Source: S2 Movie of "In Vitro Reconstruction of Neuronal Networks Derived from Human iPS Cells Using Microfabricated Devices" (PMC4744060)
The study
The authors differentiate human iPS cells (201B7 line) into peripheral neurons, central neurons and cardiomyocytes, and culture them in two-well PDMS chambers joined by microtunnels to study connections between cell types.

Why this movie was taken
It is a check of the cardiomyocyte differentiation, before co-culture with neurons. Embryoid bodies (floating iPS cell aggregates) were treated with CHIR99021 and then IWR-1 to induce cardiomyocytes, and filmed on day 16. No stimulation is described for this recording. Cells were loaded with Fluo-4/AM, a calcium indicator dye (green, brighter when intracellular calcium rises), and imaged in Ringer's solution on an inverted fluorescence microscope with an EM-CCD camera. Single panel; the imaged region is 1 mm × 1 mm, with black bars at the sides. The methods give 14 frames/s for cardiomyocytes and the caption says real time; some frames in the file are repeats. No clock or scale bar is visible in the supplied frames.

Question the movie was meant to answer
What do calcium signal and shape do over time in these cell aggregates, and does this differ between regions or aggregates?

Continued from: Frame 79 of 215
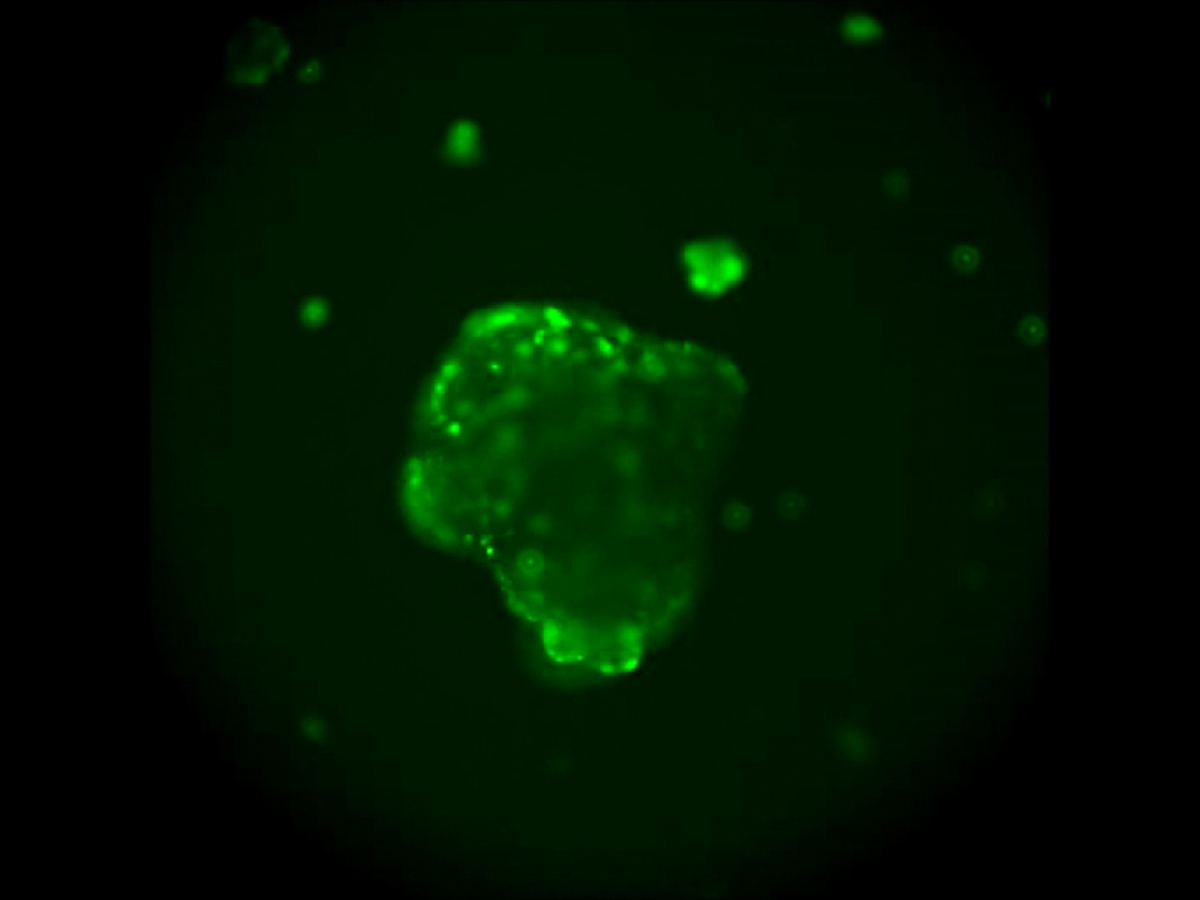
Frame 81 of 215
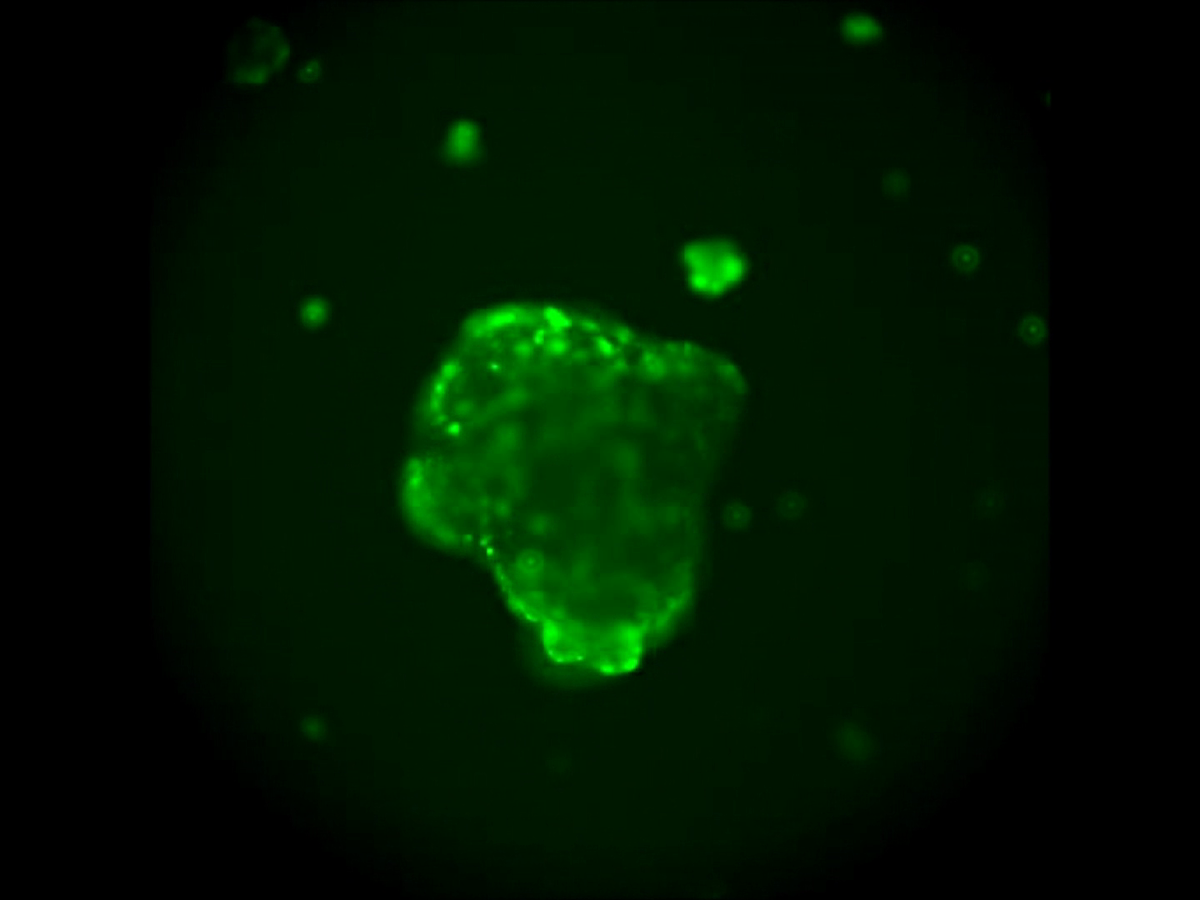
The embryoid body has begun a second spontaneous beat, and excitation now involves tissue well beyond the lower end. After one unchanged frame, probably a file repeat, Fluo-4 signal jumps in the lower tip and along both lower flanks, and rises more modestly across the interior and upper right. The upper rim and left lobe gain least. Unsaturated neighbours stay steady, so the calcium rise belongs to the tissue.

This makes an isolated lower-end event unlikely and supports coupled cells, with the lower end leading by about one captured frame, roughly 0.07 s. Cardiac tissue usually conducts at centimetres per second, which would cross 0.4 mm within a frame. The lag may therefore reflect poor coupling or simply slower calcium rise in the upper cells, so a lower pacemaker remains a guess. Scattered light may add to the interior rise. The outline shows no clear shortening, and the separate cluster does not visibly join in.

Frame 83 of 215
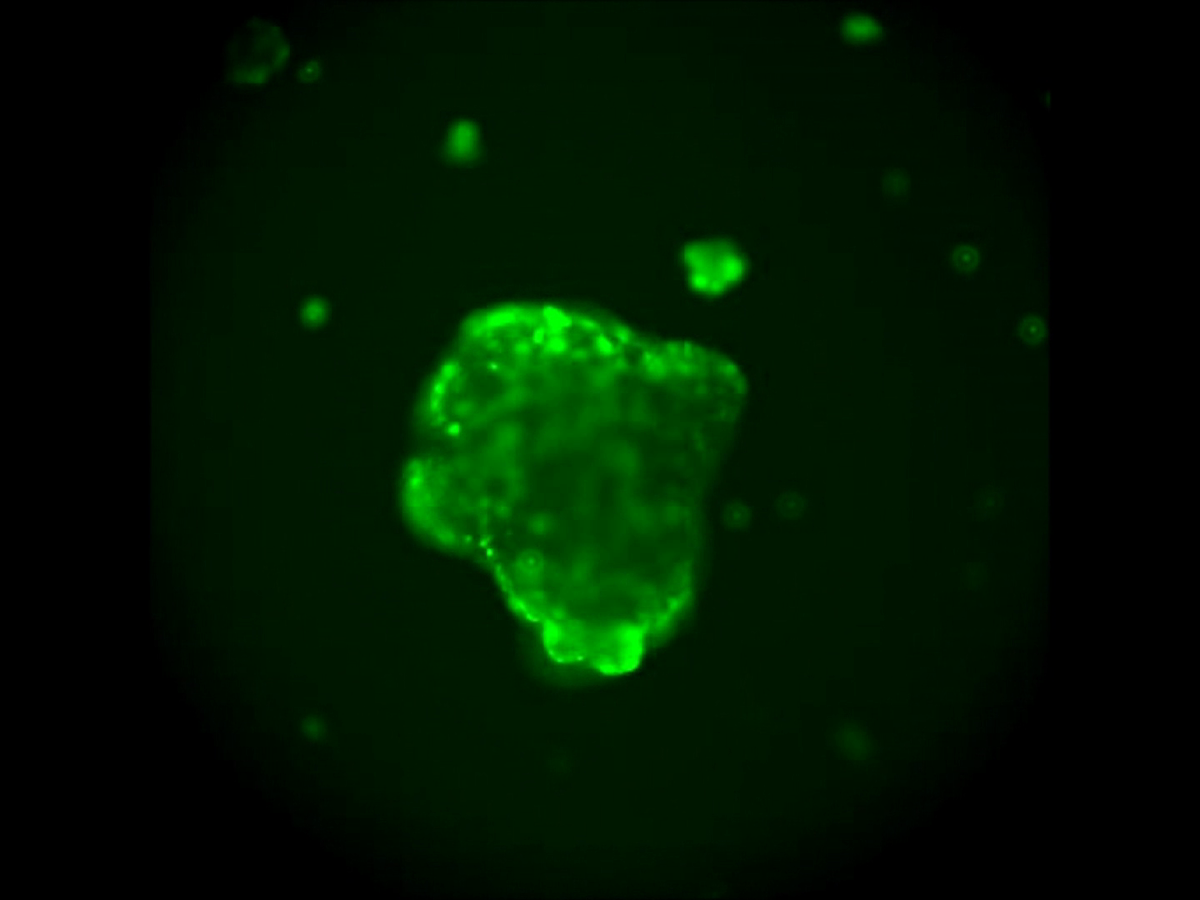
The embryoid body's second beat now involves its upper tissue as well, and the tissue starts to move. After one frame with no new change, probably a repeat, Fluo-4 signal steps up across the upper interior, upper rim, upper-right lobe and left lobe, while the right side of the lower tip approaches saturation. The unsaturated neighbours stay steady. The upper tissue, which lagged before, is catching up about two captured frames, roughly 0.14 s, after the lower end first brightened.

This strengthens the case for one coupled beat over independent firing at the lower end. Gap junctions probably carry excitation between regions, and L-type channels admit calcium as each depolarises. The order is graded, lower end first, then the middle, then the upper and left tissue, but no sharp front is resolved, so the lag could still reflect slower calcium entry or release in the upper cells rather than slow conduction.

The bright surface cells at the left indentation shift by more than 1 µm in this single step, about 0.14 s after the first calcium rise, as contraction following calcium should do. The separate cluster shows no clear matching rise.

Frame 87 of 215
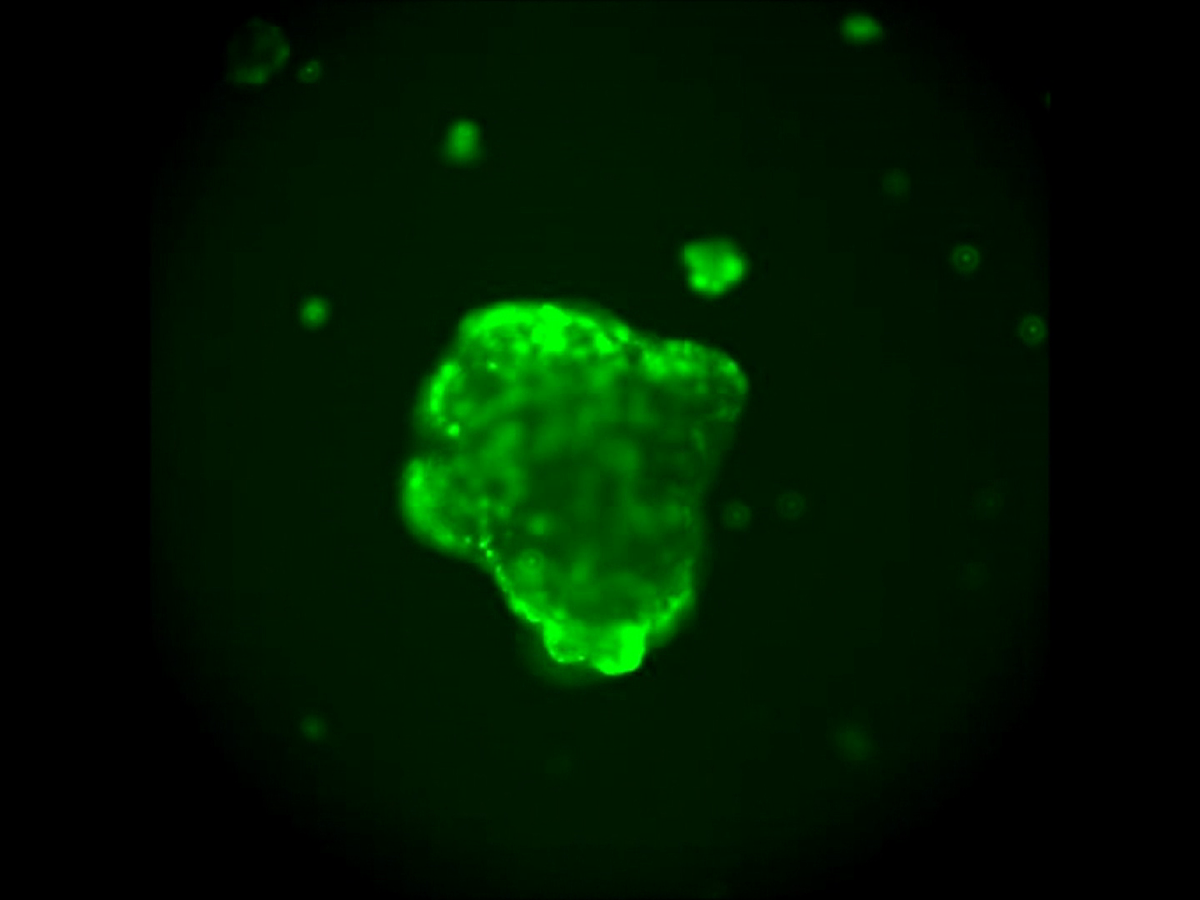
The second beat is still in its calcium upstroke, the upper tissue is now gaining most, and the contraction develops with it. Fluo-4 signal rises in small steps across the upper rim, where a few bright cells merge into a saturated patch, and in the upper-right lobe, upper interior and left lobe. The right half of the lower tip saturates, while the lower interior approaches its peak. The same upper and left tissue rose late in the first beat, so this regional difference repeats.

Half of the rise is reached progressively later from the tip through the middle to the upper-left rim, about 0.12 s over 0.3 mm. As conduction that would be only about 3 mm/s, against about 35 mm/s in day-18 stem-cell-derived cardiomyocyte sheets (PMC5339708). The upper cells also climb more slowly, not just later, so slow calcium entry or release probably explains part of the lag, with poor coupling as an alternative.

The spots at the left indentation are now displaced by nearly 3 µm, while the upper-right corner and lower tip begin to shift in other directions. The tissue therefore twists slightly rather than sliding as a whole; brightening alone could not move separate spots this way. Neighbouring clumps and the separate cluster show no clear response.

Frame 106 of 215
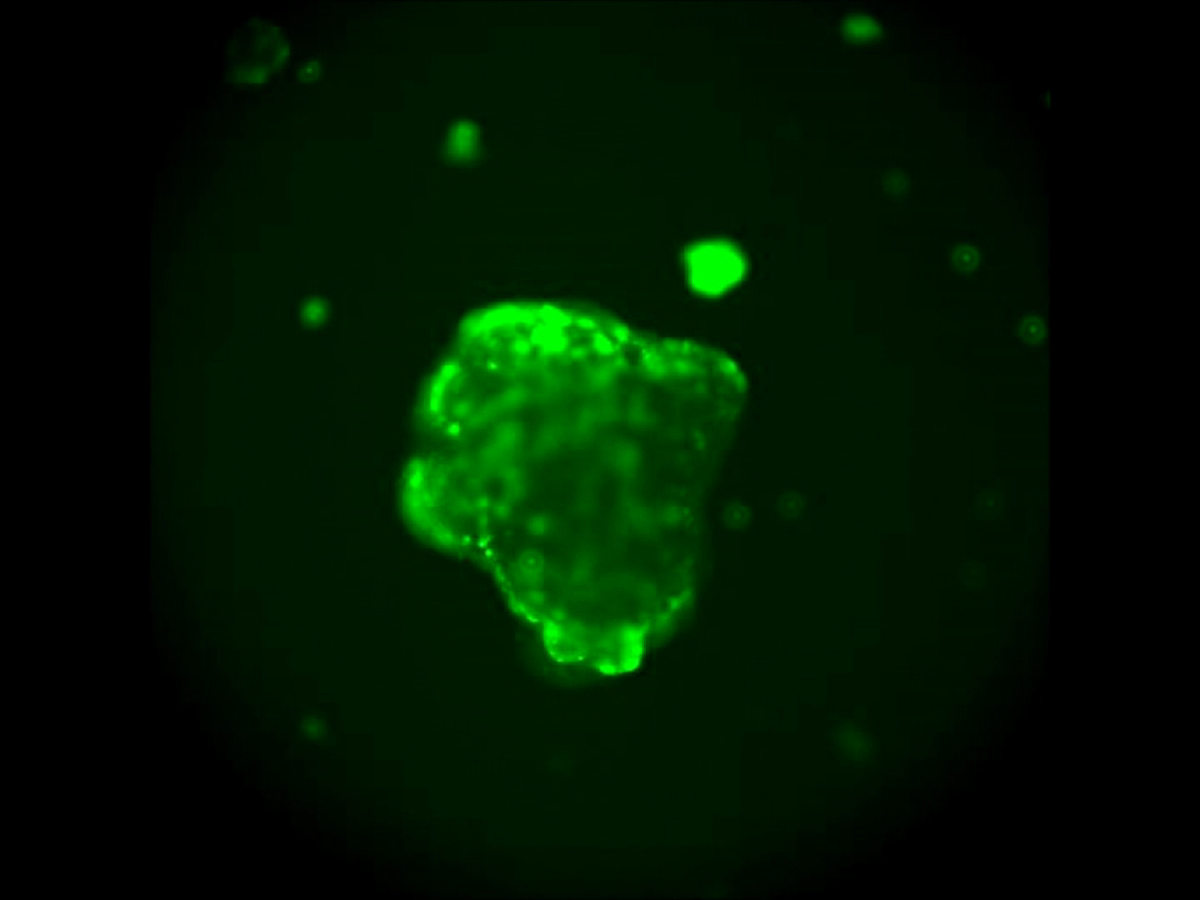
The separate cluster now fires its own calcium transient while the main embryoid body is already recovering, so the two are beating independently. The cluster's Fluo-4 signal is steady at first, then rises in all its lobes at once late in the interval, until they merge into one saturated mass. The other neighbours stay steady, so illumination is not the cause. With no visible tissue bridge, the cluster probably lacks gap-junction contact with the main body and has its own pacemaking cells. This corrects the early suggestion of damaged cells: its initial saturation and slow dimming were probably the tail of a previous beat.

In the main body, the upper rim gains more, peaks, then separates into individual cells again as SERCA and the sodium-calcium exchanger overtake calcium entry. The lower tissue, which rose first, has already lost more than half of its rise while the upper rim and left lobe keep about two-thirds, so the regional lag persists into recovery.

The main body's surface cells stay displaced by about 3 µm through the calcium peak and only then start to move back, so its contraction is sustained for roughly half a second. The cluster's filled notches could be glow, so its own contraction cannot be judged.

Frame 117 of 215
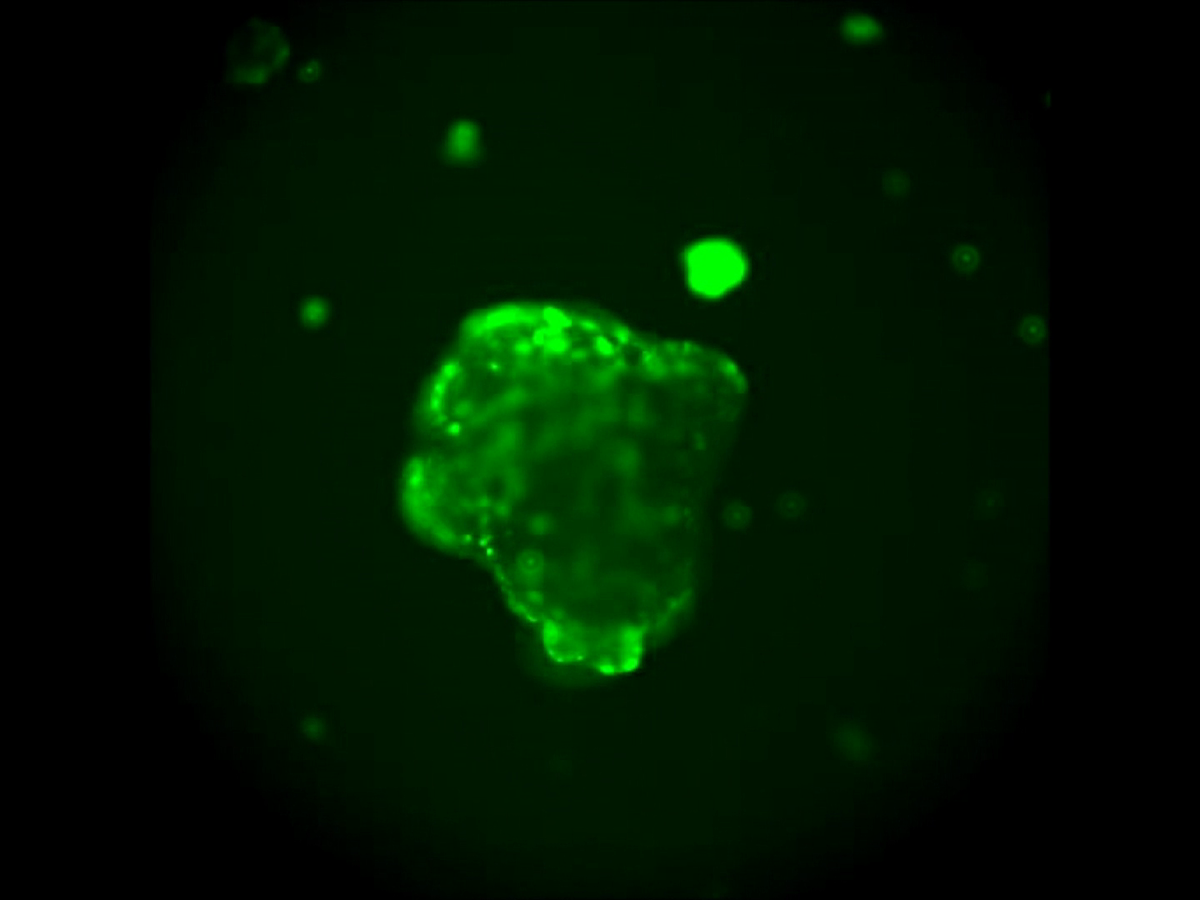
The main embryoid body keeps clearing calcium from its second beat and relengthens, while the separate cluster climbs to its own calcium peak. In the main body, Fluo-4 signal falls gradually in the upper rim, left lobe, interior and lower tip. The saturated patch in the upper rim resolves further into individual cells, and the right half of the lower tip shrinks back toward its bright margin. The lower tissue stays ahead, at about a quarter of its rise when the upper tissue is near 40%, as in the first beat. Removal by SERCA and the sodium-calcium exchanger probably continues to outpace calcium entry.

The bright spots at the left indentation move back by nearly 2 µm and approach their resting place. The same return came with falling calcium in the first beat, so the tissue repeats a small cycle of contraction and relaxation.

The cluster's core is fully saturated, but its fainter upper part keeps brightening and levels off by the end of the interval, about half a second after its onset. Its beat does not disturb the main body's decline, which supports separate pacing. The cluster looks slightly rounder; this could be contraction, but glow filling the notches is as likely.

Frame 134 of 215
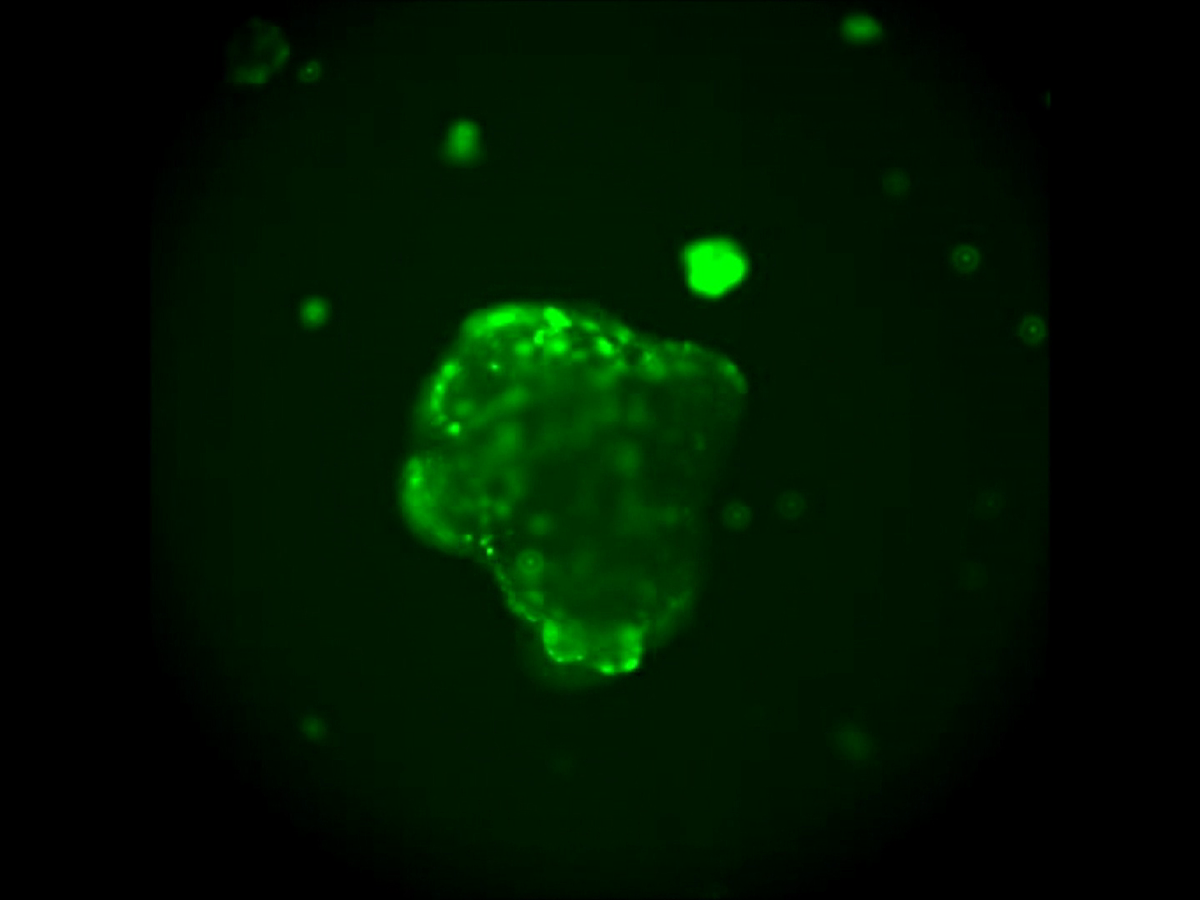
Both aggregates are now clearing calcium, each from its own beat. The separate cluster has passed its peak: its core stays saturated for most of the interval, while its fainter upper-right margin dims steadily and a notch begins to reappear between its lobes. A rise followed by a fall completes a real transient, which bleaching cannot explain. The cluster's overall size and position hardly change, so its earlier rounding was more likely glow filling the notches than contraction, although slight relaxation would look similar.

In the main embryoid body, the diffuse signal in the upper interior, left lobe and lower tip keeps falling smoothly, and upper-rim cells separate further, with no rebound. This repeats the slow tail of the first beat, so slow removal by SERCA and the sodium-calcium exchanger is probably a steady property of these cells, perhaps exaggerated by dye buffering. The spots at the left indentation complete their return to rest early in this interval and then hold still, so the tissue is mechanically relaxed before calcium has fully recovered.

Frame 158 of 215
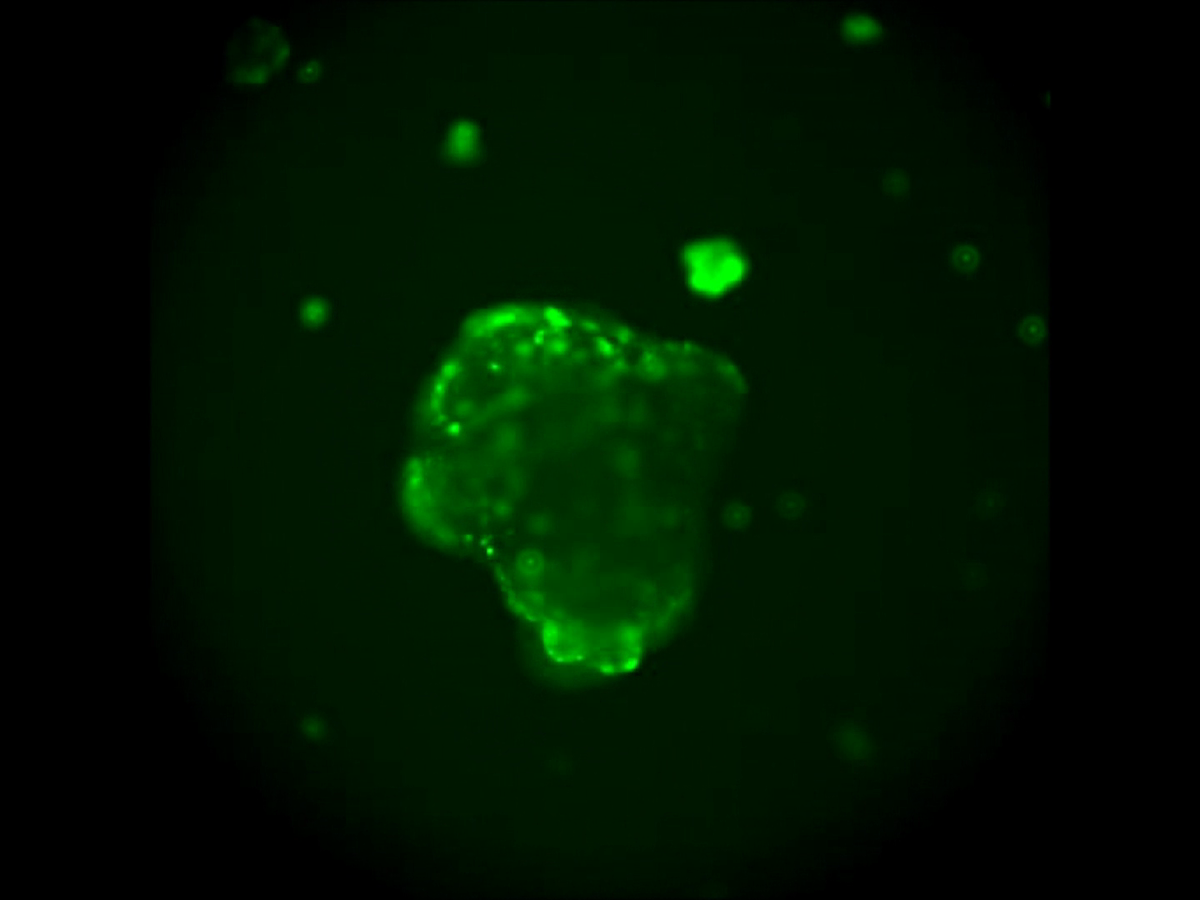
The main embryoid body returns to diastolic calcium over most of this interval, and its lower end then appears to start a third spontaneous beat. Fluo-4 signal drifts down in the upper interior, upper right and left lobe, as slow removal by SERCA and the sodium-calcium exchanger would produce. By the last frame, the lower tip fills in between its bright margins and both lower flanks brighten modestly, while the upper tissue shows no comparable rise.

This repeats the order at the second onset, favouring a consistently early lower region, either near the pacemaking cells or simply quicker to raise calcium. The spacing from the previous onset is also similar to that between the first two, which fits regular automaticity, though the new rise still needs confirmation.

The separate cluster keeps recovering on its own schedule: its lobes and notches re-emerge as calcium falls, and it shows no response to the main body's onset. Neither aggregate visibly changes shape.

